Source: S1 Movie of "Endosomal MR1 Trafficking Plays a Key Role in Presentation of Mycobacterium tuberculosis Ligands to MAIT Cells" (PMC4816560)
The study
The authors ask where the antigen-presenting molecule MR1 is found in human airway epithelial cells, and which trafficking proteins matter when it presents ligands from Mycobacterium tuberculosis to MAIT cells, a class of T cells. They use a GFP fusion of MR1, imaging, flow cytometry, gene knockdown and T cell assays.

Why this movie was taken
It is part of the basic description of MR1 under resting conditions. BEAS-2B cells (a human bronchial epithelial line) were transfected with a plasmid encoding MR1 fused to GFP and incubated for 30 hours; the caption mentions no infection or added ligand. Green is MR1-GFP, the only marker described. There is one panel, with a grid and tick marks drawn by the display software. The methods describe high-resolution wide-field imaging with deconvolution. Cells were imaged live every 5 s for 10 min; no clock is printed, and the file has more frames than that interval implies, so time per frame is unsure. Scale bar 10 µm.

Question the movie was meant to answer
How is MR1-GFP distributed in a living cell, and does that distribution change over minutes?

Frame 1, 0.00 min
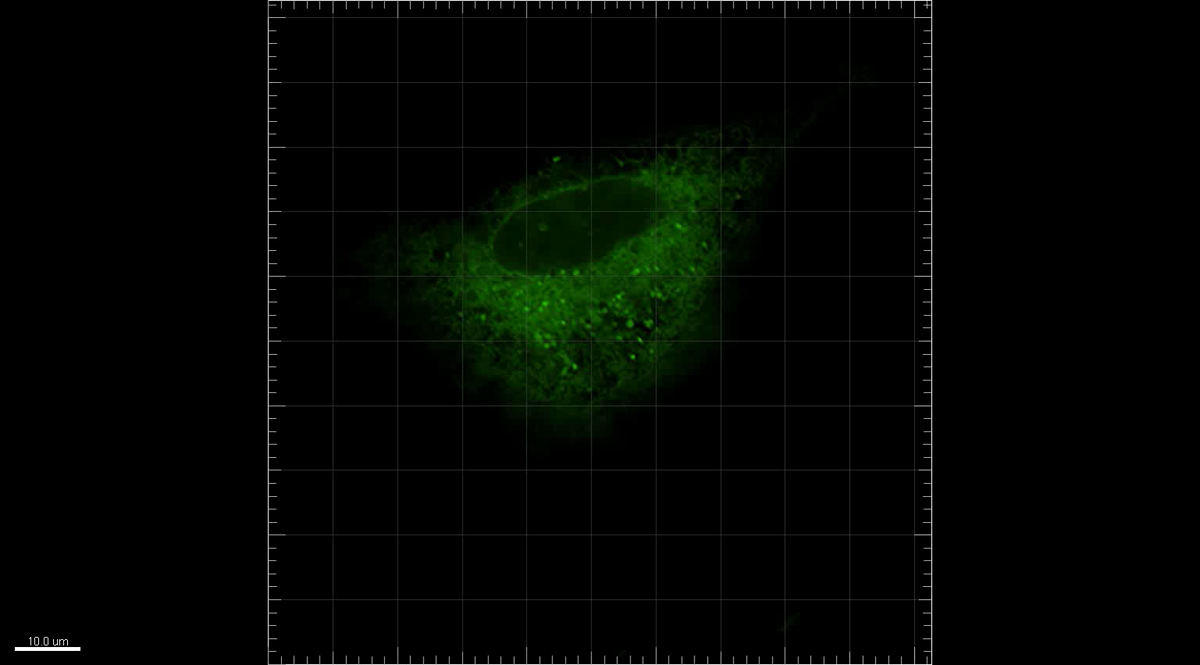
This bronchial epithelial cell holds MR1-GFP in two kinds of compartment: a large pool that looks like endoplasmic reticulum (ER), and a smaller set of vesicles. MR1 is an MHC class I-like protein made in the ER. Other work shows that it captures small microbial metabolites, many from riboflavin synthesis, and that ligand binding helps it leave for the surface, where MAIT cells inspect it. Without ligand, most MR1 stays inside the cell, so little is displayed until there is something to present.

The frame fits that resting state. MR1-GFP traces a fine mesh through the cytoplasm and a thin rim around the nucleus, as expected for an ER membrane protein, because the nuclear envelope is continuous with the ER. The nuclear interior is nearly empty, which argues against much free GFP. Brighter spots, up to about 1 µm across, cluster in the cytoplasm on one side of the nucleus; they are probably endosomal or lysosomal, though no second marker identifies them and overexpression could enlarge either pool. No bright line marks the plasma membrane, so surface MR1 appears low, although thin edges would be faint here anyway.

The movie now asks whether these vesicles move, and whether the balance between the pools shifts within minutes.

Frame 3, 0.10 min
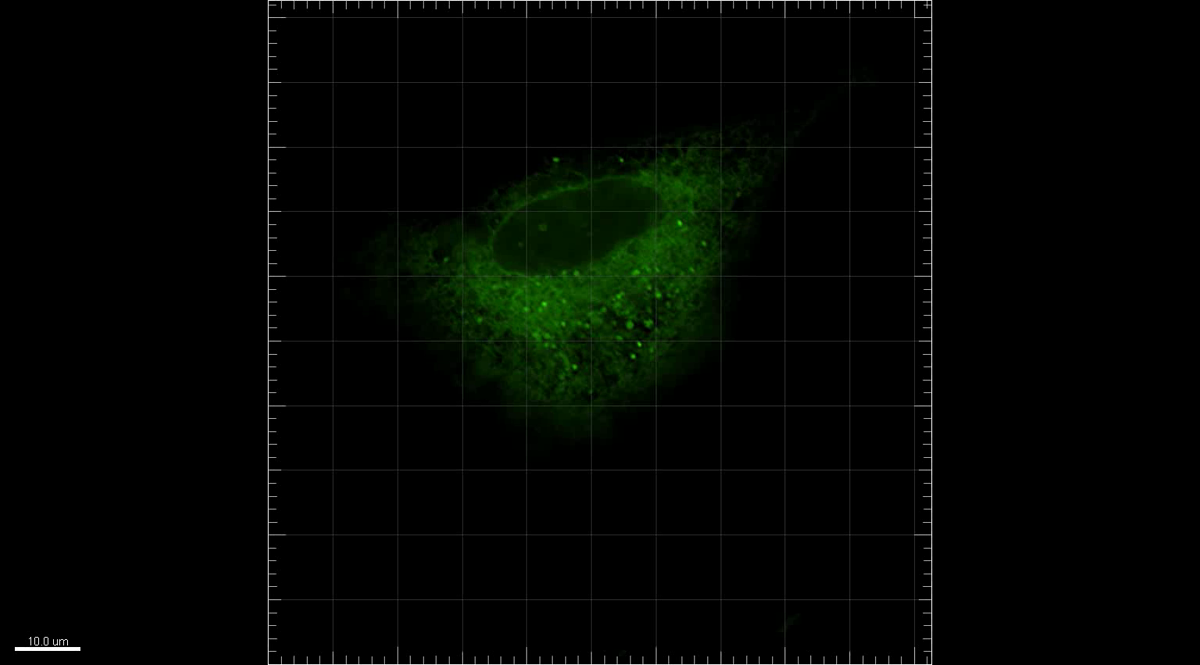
Over these few seconds most MR1-GFP vesicles stay where they are, while a minority shift by about a micrometre or less. The largest vesicles, the pair against the nuclear envelope and those further out in the cytoplasm keep their places, so they are probably tethered or between runs. By contrast, a small cluster beside the larger vesicles has rearranged, and one vesicle in the thin cytoplasm on the opposite flank has moved slightly. Short steps like these could be brief motor-driven movement on microtubules or jostling in the cytoplasm; two time points cannot separate them.

A compact spot now sits in the thin cytoplasm across the nucleus from the main cluster, where a short curved element lay before. It may be a vesicle arriving or coming into focus.

The fine mesh is also redrawn in detail, including a strand arching off the nuclear rim, which fits ER tubules that remodel within seconds. The balance between ER-like and vesicular MR1 has not visibly changed.

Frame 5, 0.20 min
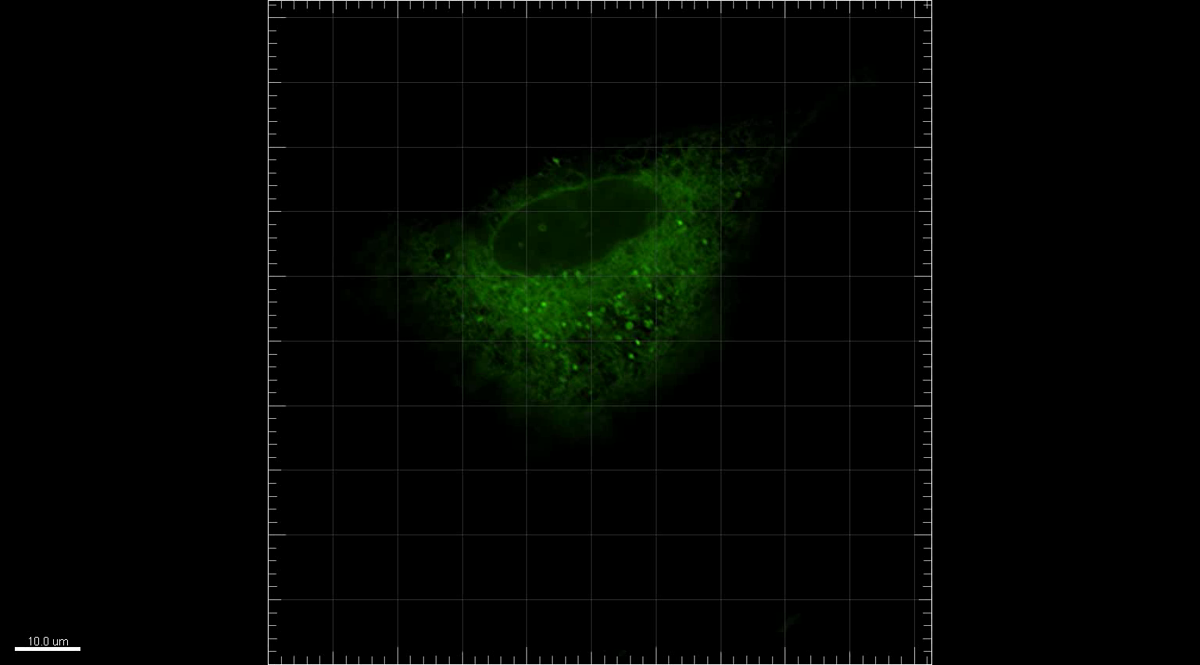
Most MR1-GFP vesicles remain held in place: the pair against the nuclear envelope, the largest one and its neighbours all keep their positions. A few are more mobile. A bright vesicle now sits in the cytoplasm between the two main groups, where no comparable spot was visible before; it could have travelled there along a microtubule or risen into focus, but its path was not caught. At one end of the cell, another vesicle has shifted by a little under a micrometre beside a round area lacking MR1-GFP, possibly a vacuole.

The spot that appeared across the nucleus in the last interval is gone, and a fine looping strand occupies that area. It was therefore not a lasting arrival; a vesicle passing through the focal plane or a bright stretch of moving ER tubule would both fit.

The ER-like mesh keeps rearranging locally, without visible net transfer of MR1 into vesicles or to the cell edge.

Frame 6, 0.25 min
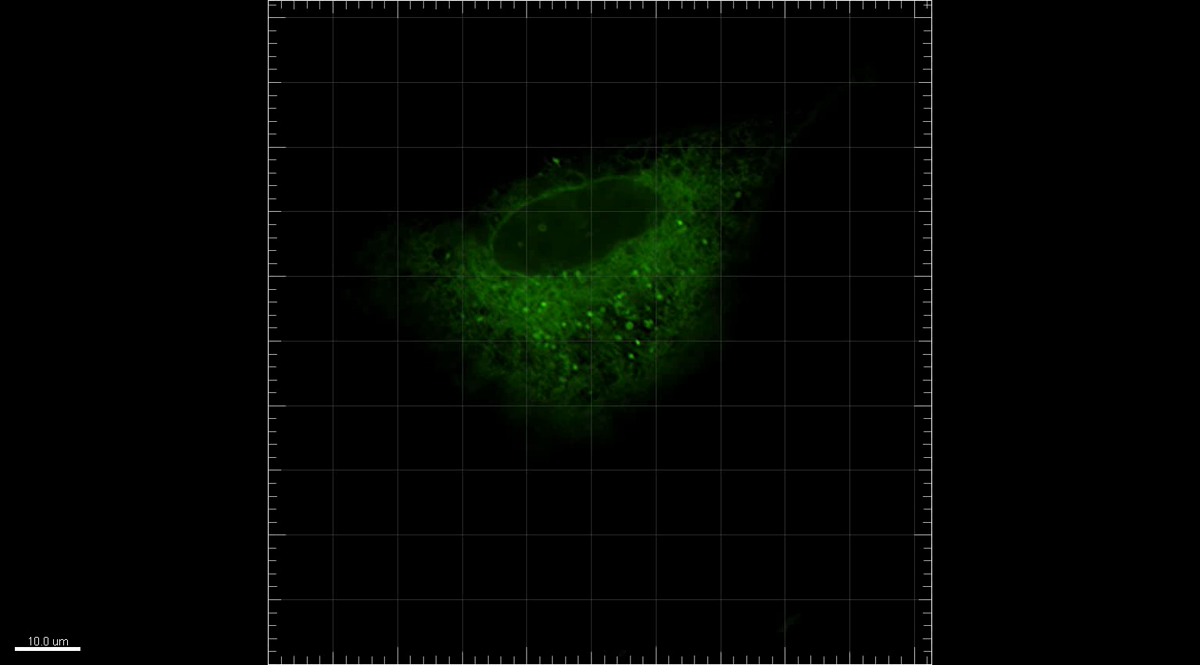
MR1-GFP shows no visible redistribution over this step: the vesicles, including the bright one between the two main groups and the one beside the possible vacuole, keep their positions, and the looping strand across the nucleus keeps its shape. Even the fine ER-like mesh matches, although it was redrawn in each earlier interval. ER tubules and every mobile vesicle are unlikely to pause together in a living cell, so this is probably the same exposure shown twice, which would fit a file with more frames than the 5 s imaging interval implies. The match therefore says little about whether the vesicles are tethered, and it cannot show that the bright vesicle between the groups has settled there.

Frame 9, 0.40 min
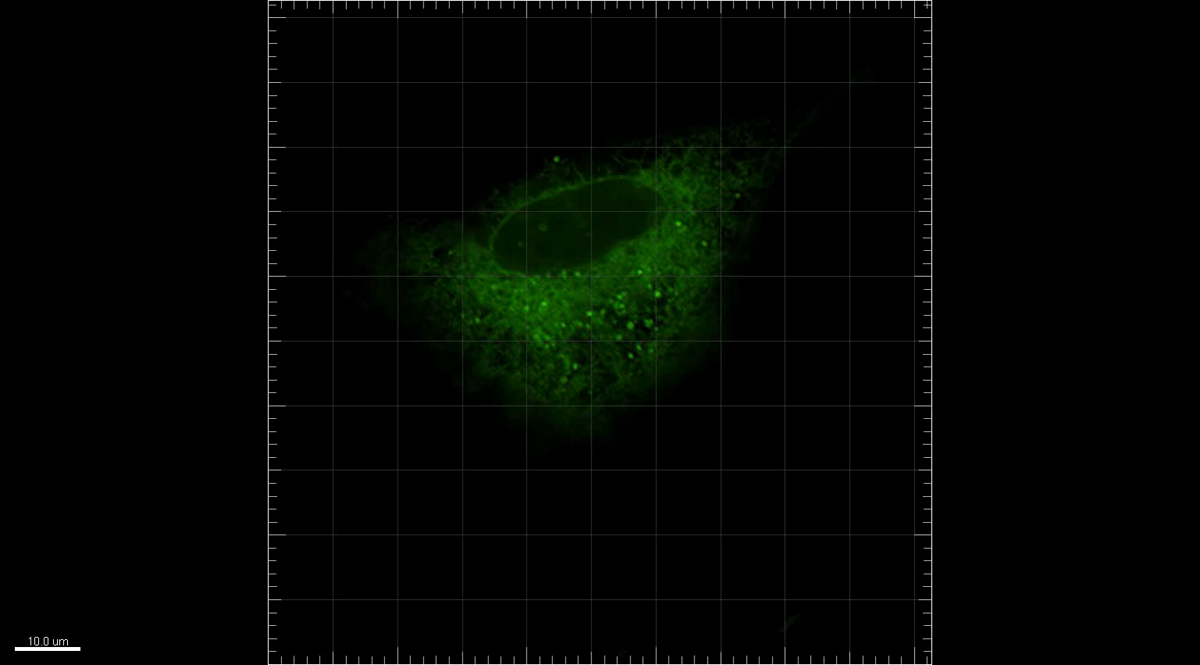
MR1-GFP vesicles and the ER-like mesh are moving again, which supports reading the previous match as a repeated exposure rather than a pause. The loop across the nucleus has opened into short, branching strands. The strand arching off the nuclear rim is still rooted there, but it has swung into a steeper, straighter line, so this ER-like element has been reshaped rather than lost. Changes this fast fit ER tubules extending, retracting and sliding, although movement through the focal plane could contribute.

Vesicles behave differently even when they are neighbours. In a close pair at the outer side of the main cluster, one has shifted by just under a micrometre while the other has stayed. That argues against whole-cell drift and for local forces, probably motors or contact with moving ER. The vesicle beside the possible vacuole has also shifted slightly. The largest vesicle, the perinuclear pair and the bright one between the two groups hold position, so that last vesicle has now paused across genuinely new images.

The overall split between ER-like and vesicular MR1 is unchanged, with no build-up at the cell edge.

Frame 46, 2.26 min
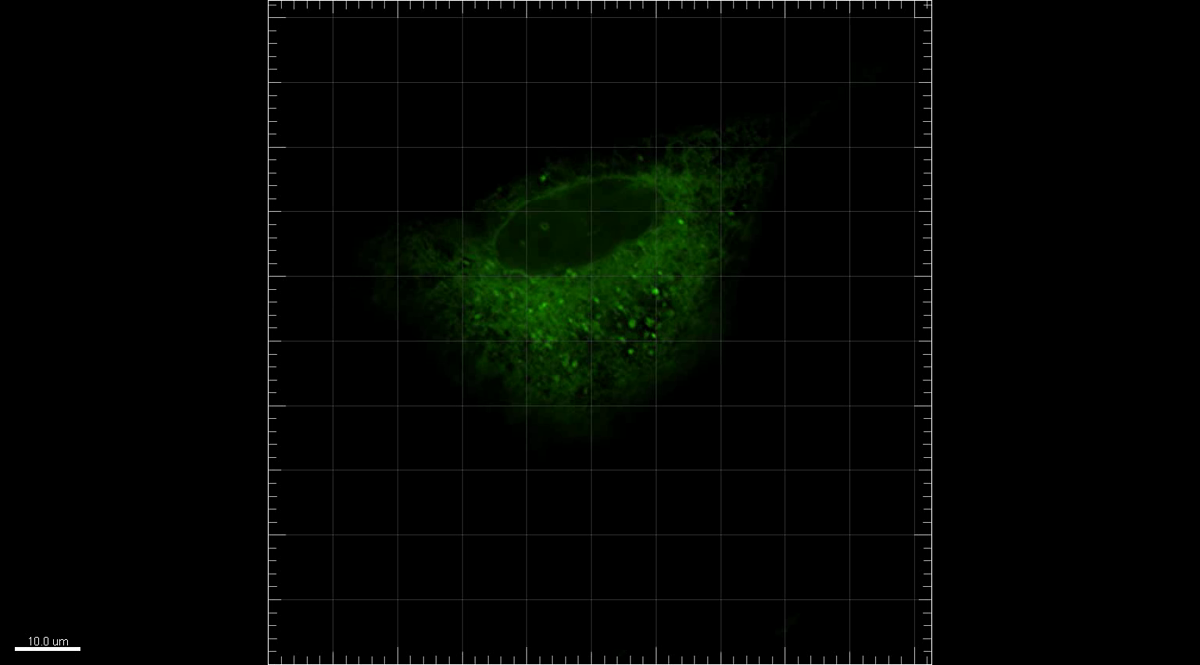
Over almost two minutes the cell keeps the same MR1-GFP arrangement while its individual carriers are reshuffled, so the steady pattern hides continual movement. The two largest vesicles in the main group stay within about half a micrometre of their places, which makes tethering or crowding more likely than a short pause. On their nuclear side, another vesicle brightened, moved about 1.5 µm away from them and came most of the way back, so restraint is not shared by every neighbour. The tight cluster of small vesicles beside the pair has come apart into separate, partly elongated carriers. The bright vesicle between the two groups held its site for over a minute and then was lost within a few images, so its hold was temporary; departure or leaving focus could each explain this.

Across the nucleus, an outlying vesicle moved about 3 µm toward the nuclear envelope in the first 1.2 min. Bright elements then lay along the envelope, and its identity was lost among them. A compact vesicle stands close to the envelope again now, within about 1.5 µm of that last position; it may be the same one.

A small MR1-GFP ring within the nuclear outline persists; it is probably an infolding of the nuclear envelope seen in cross-section. On the vesicle-rich side, the envelope has begun to bow inward over a small MR1-poor pocket. The ER-like mesh is redrawn but still dominates. The whole cell has dimmed by about a tenth, centre and thin ends alike, which fits bleaching better than retraction. No surface build-up is evident.

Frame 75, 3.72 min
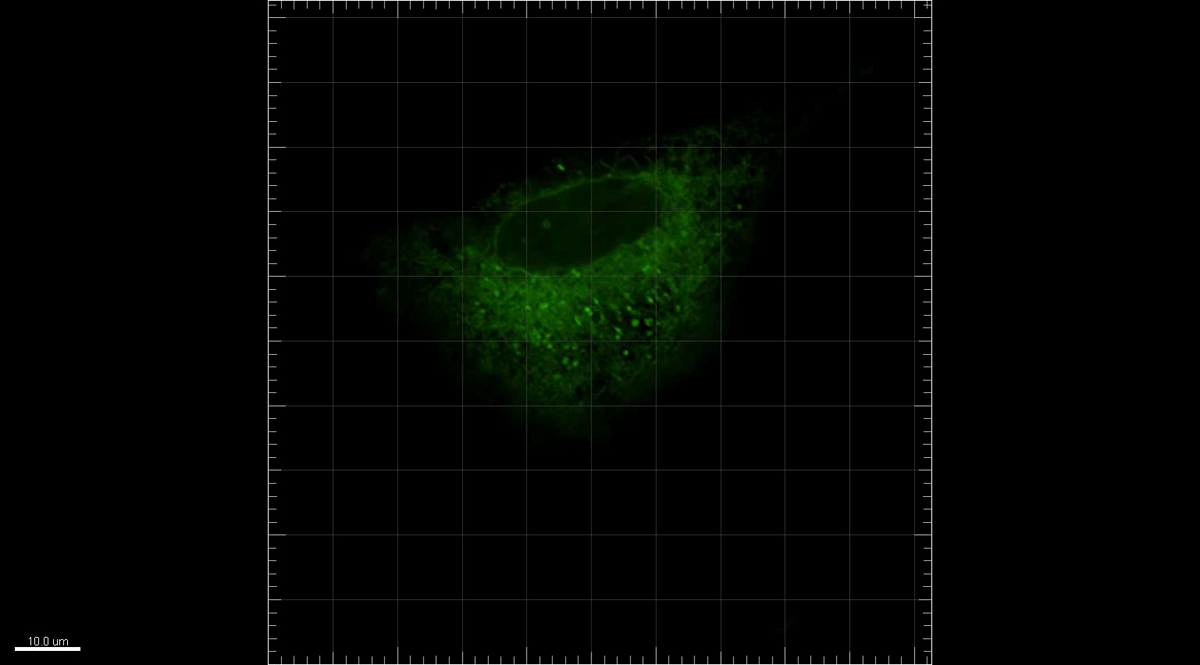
Small MR1-GFP carriers keep exchanging around a stable group of larger compartments. The two largest vesicles still sit side by side within about half a micrometre of their earlier places, in a region poor in ER-like mesh, so tethering or crowding now has support over several minutes. Their bright neighbour on the nuclear side behaved differently: it moved about 1 µm toward the pair, then dropped out between one image and the next at about 3.3 min, leaving only dim, elongated spots nearby. A fast departure or a step out of focus would both fit. Small vesicles, some elongated, are slightly more numerous toward the other main group. A bright spot flanking the nucleus faded in place over several images, which suggests slow loss of focus more than a sudden run.

Across the nucleus, a bright vesicle could be followed from image to image to a position about 3 µm from where it was. It moved in steps mostly below half a micrometre, at roughly 2 µm per minute, which is closer to stop-and-go movement than a sustained motor run. It briefly resolved into two spots before looking single again: two carriers in contact, or one carrier with a short tubule.

Nearby, curled ER-like tubules have a new layout. The MR1-poor gap in the thin end of the cell, round at first, has stretched into a wedge. The ring within the nuclear outline persists, and neither MR1 pool visibly grows at the other's expense.

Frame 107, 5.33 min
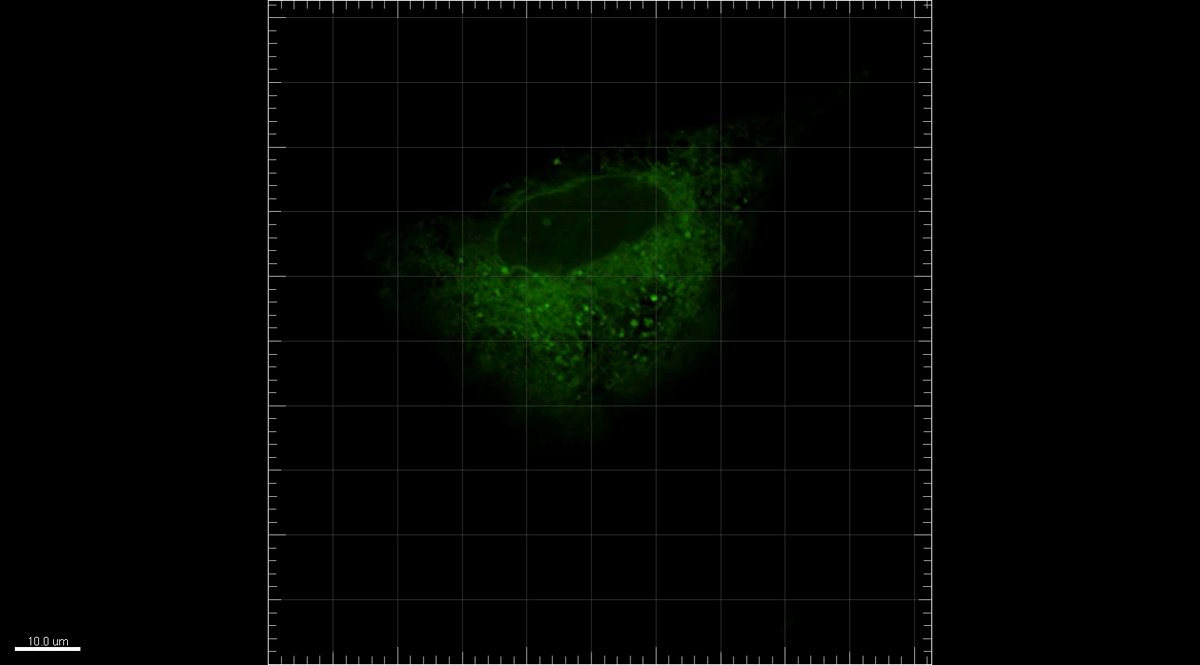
MR1-GFP keeps cycling through small, changeable carriers while the larger compartments stay put. The two largest vesicles remain side by side in their mesh-poor pocket, extending the case for tethering or crowding to about five minutes. A vesicle next to them, toward the nucleus, outshines both again. It became bright between one image and the next at about 4.2 min, close to where a similarly bright vesicle had been lost a minute earlier. A return into focus is therefore the simplest reading; a new arrival, or fusion with another MR1 carrier, cannot be excluded.

Small and elongated vesicles between the two main groups come and go without a lasting rise or fall, and nothing accumulates at the cell edge, so there is no sign of export. A bright vesicle reached the nuclear envelope at about 5 min and stays at the edge of the MR1-poor pocket there. That pocket has become deeper and darker, with the envelope arching over it. The nucleus has crept about 1 µm away from the vesicle-rich cytoplasm since the start, so the pocket may open as the two part, or an unlabelled organelle may fill it.

Across the nucleus, the lone vesicle lies only about 1 µm from its last position after wandering some 5 µm, which supports the stop-and-go reading. It again resolved briefly into two spots that came back together. ER-like MR1 still predominates, about a fifth dimmer than at the start, probably from bleaching.

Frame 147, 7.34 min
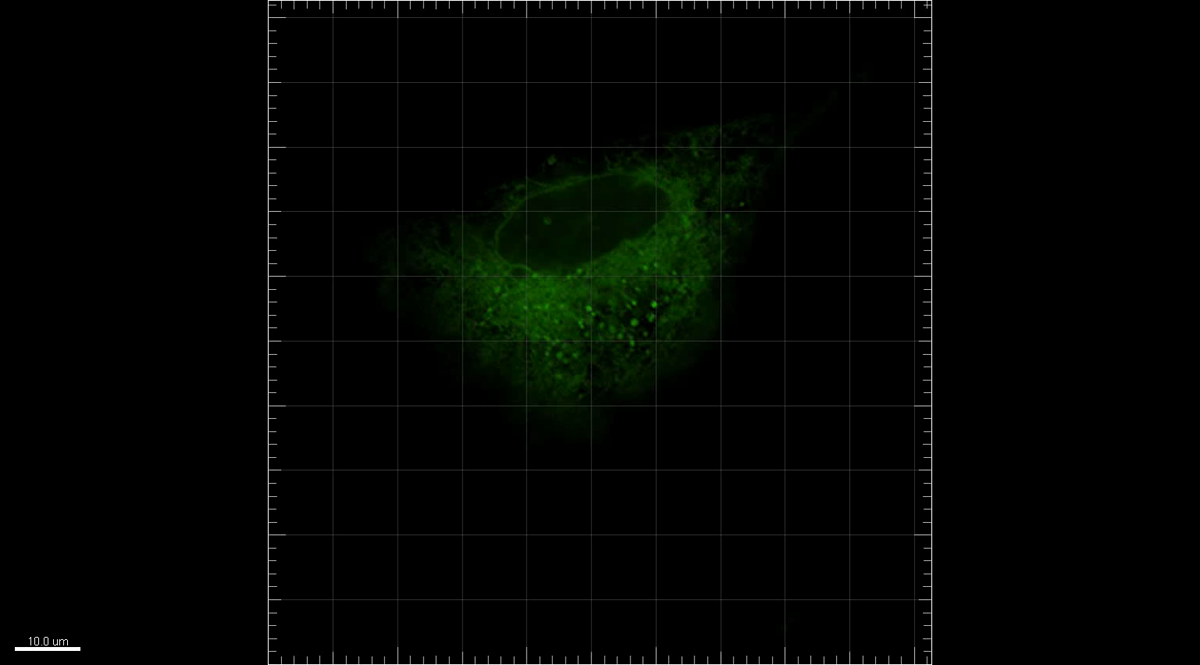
The larger MR1-GFP compartments, steady for minutes, are now shifting relative to one another, so whatever holds them restrains them loosely. One of the two largest vesicles is still within a fraction of a micrometre of its place, but its partner has moved by nearly 1 µm and no longer sits level with it. Crowding or a flexible link to the cytoskeleton fits this better than fixed anchorage. The bright vesicle on their nuclear side is about 1 µm closer to the pair than before, but it was out of view for several images around 6.7 min, so this may be a different vesicle. All remain distinct, with no sign of fusion among them.

Small and elongated carriers are still visible among them, and several rounded ones stand out farther from the nucleus. The bright vesicle at the nuclear envelope held its site for over a minute, then faded by about 6.6 min. The MR1-poor pocket beside it remains, so the pocket does not depend on that contact.

Across the nucleus, the lone vesicle shuttled back and forth within about 2 µm, then became dim and broader at about 6.5 min. It can be followed through the change, so this is probably the same vesicle leaving the best focus rather than its replacement by ER tubules, although loss of MR1-GFP is possible. ER-like MR1, including the nuclear rim and the ring within its outline, persists without surface build-up.

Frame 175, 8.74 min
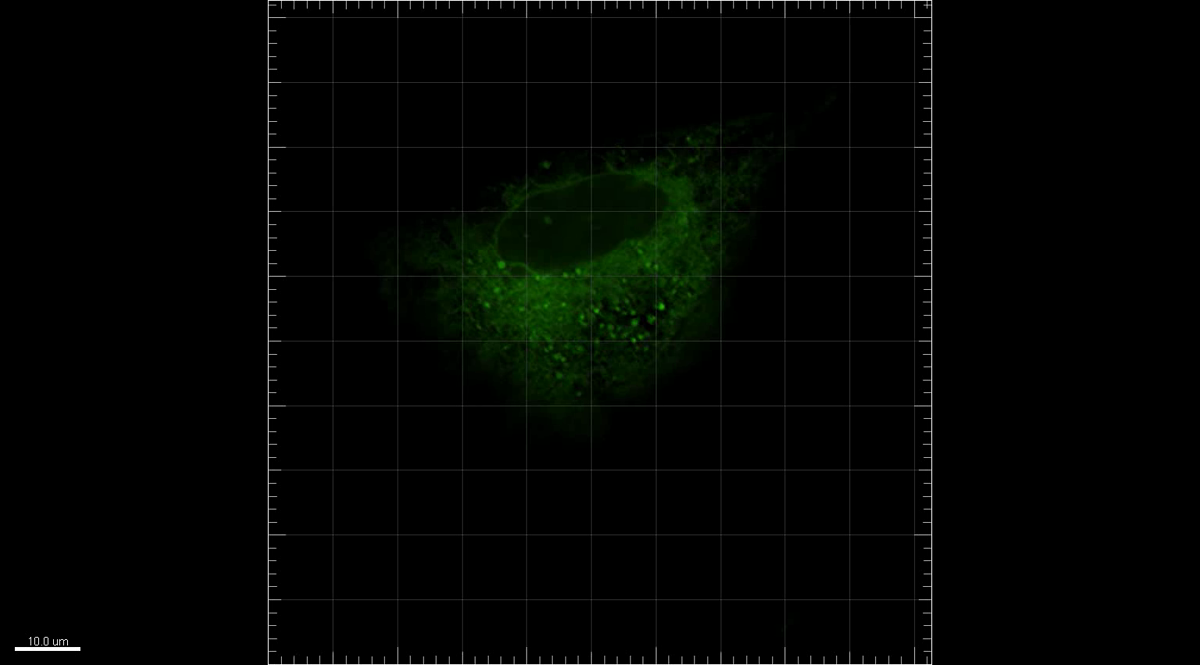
The endosome-like MR1-GFP compartments are still being reshuffled locally, and no coordinated wave carries them outward. In the main group, one large vesicle has kept its place while the bright neighbour on the nuclear side has moved just over 1 µm away from the pair, toward the flank of the cell, which again favours loose restraint. More compact vesicles stand out around them, while the mesh-poor pocket keeps about the same size. Local gathering or a better focal position would explain this; new transfer of MR1 from the ER is not needed.

A bright vesicle sits against the nuclear envelope again, at the edge of the arched MR1-poor pocket. This is within about half a micrometre of the site occupied between about 5 and 6.5 min, so the site itself seems to attract or hold carriers. Its arrival was caught: one bright vesicle appeared nearby at about 7.5 min, a second came alongside, and by 7.9 min a single, somewhat brighter spot stood at the envelope. The two may have fused, or they may overlap or have docked below the resolution. The spot stays for the rest of the interval, while it and the pocket's edge creep about 1 µm together. Two small spots in the outlying cytoplasm are no longer evident.

Across the nucleus, the dim vesicle looks more compact again within about 1 µm, which fits a return toward focus. ER-like MR1 still predominates, without visible surface build-up.

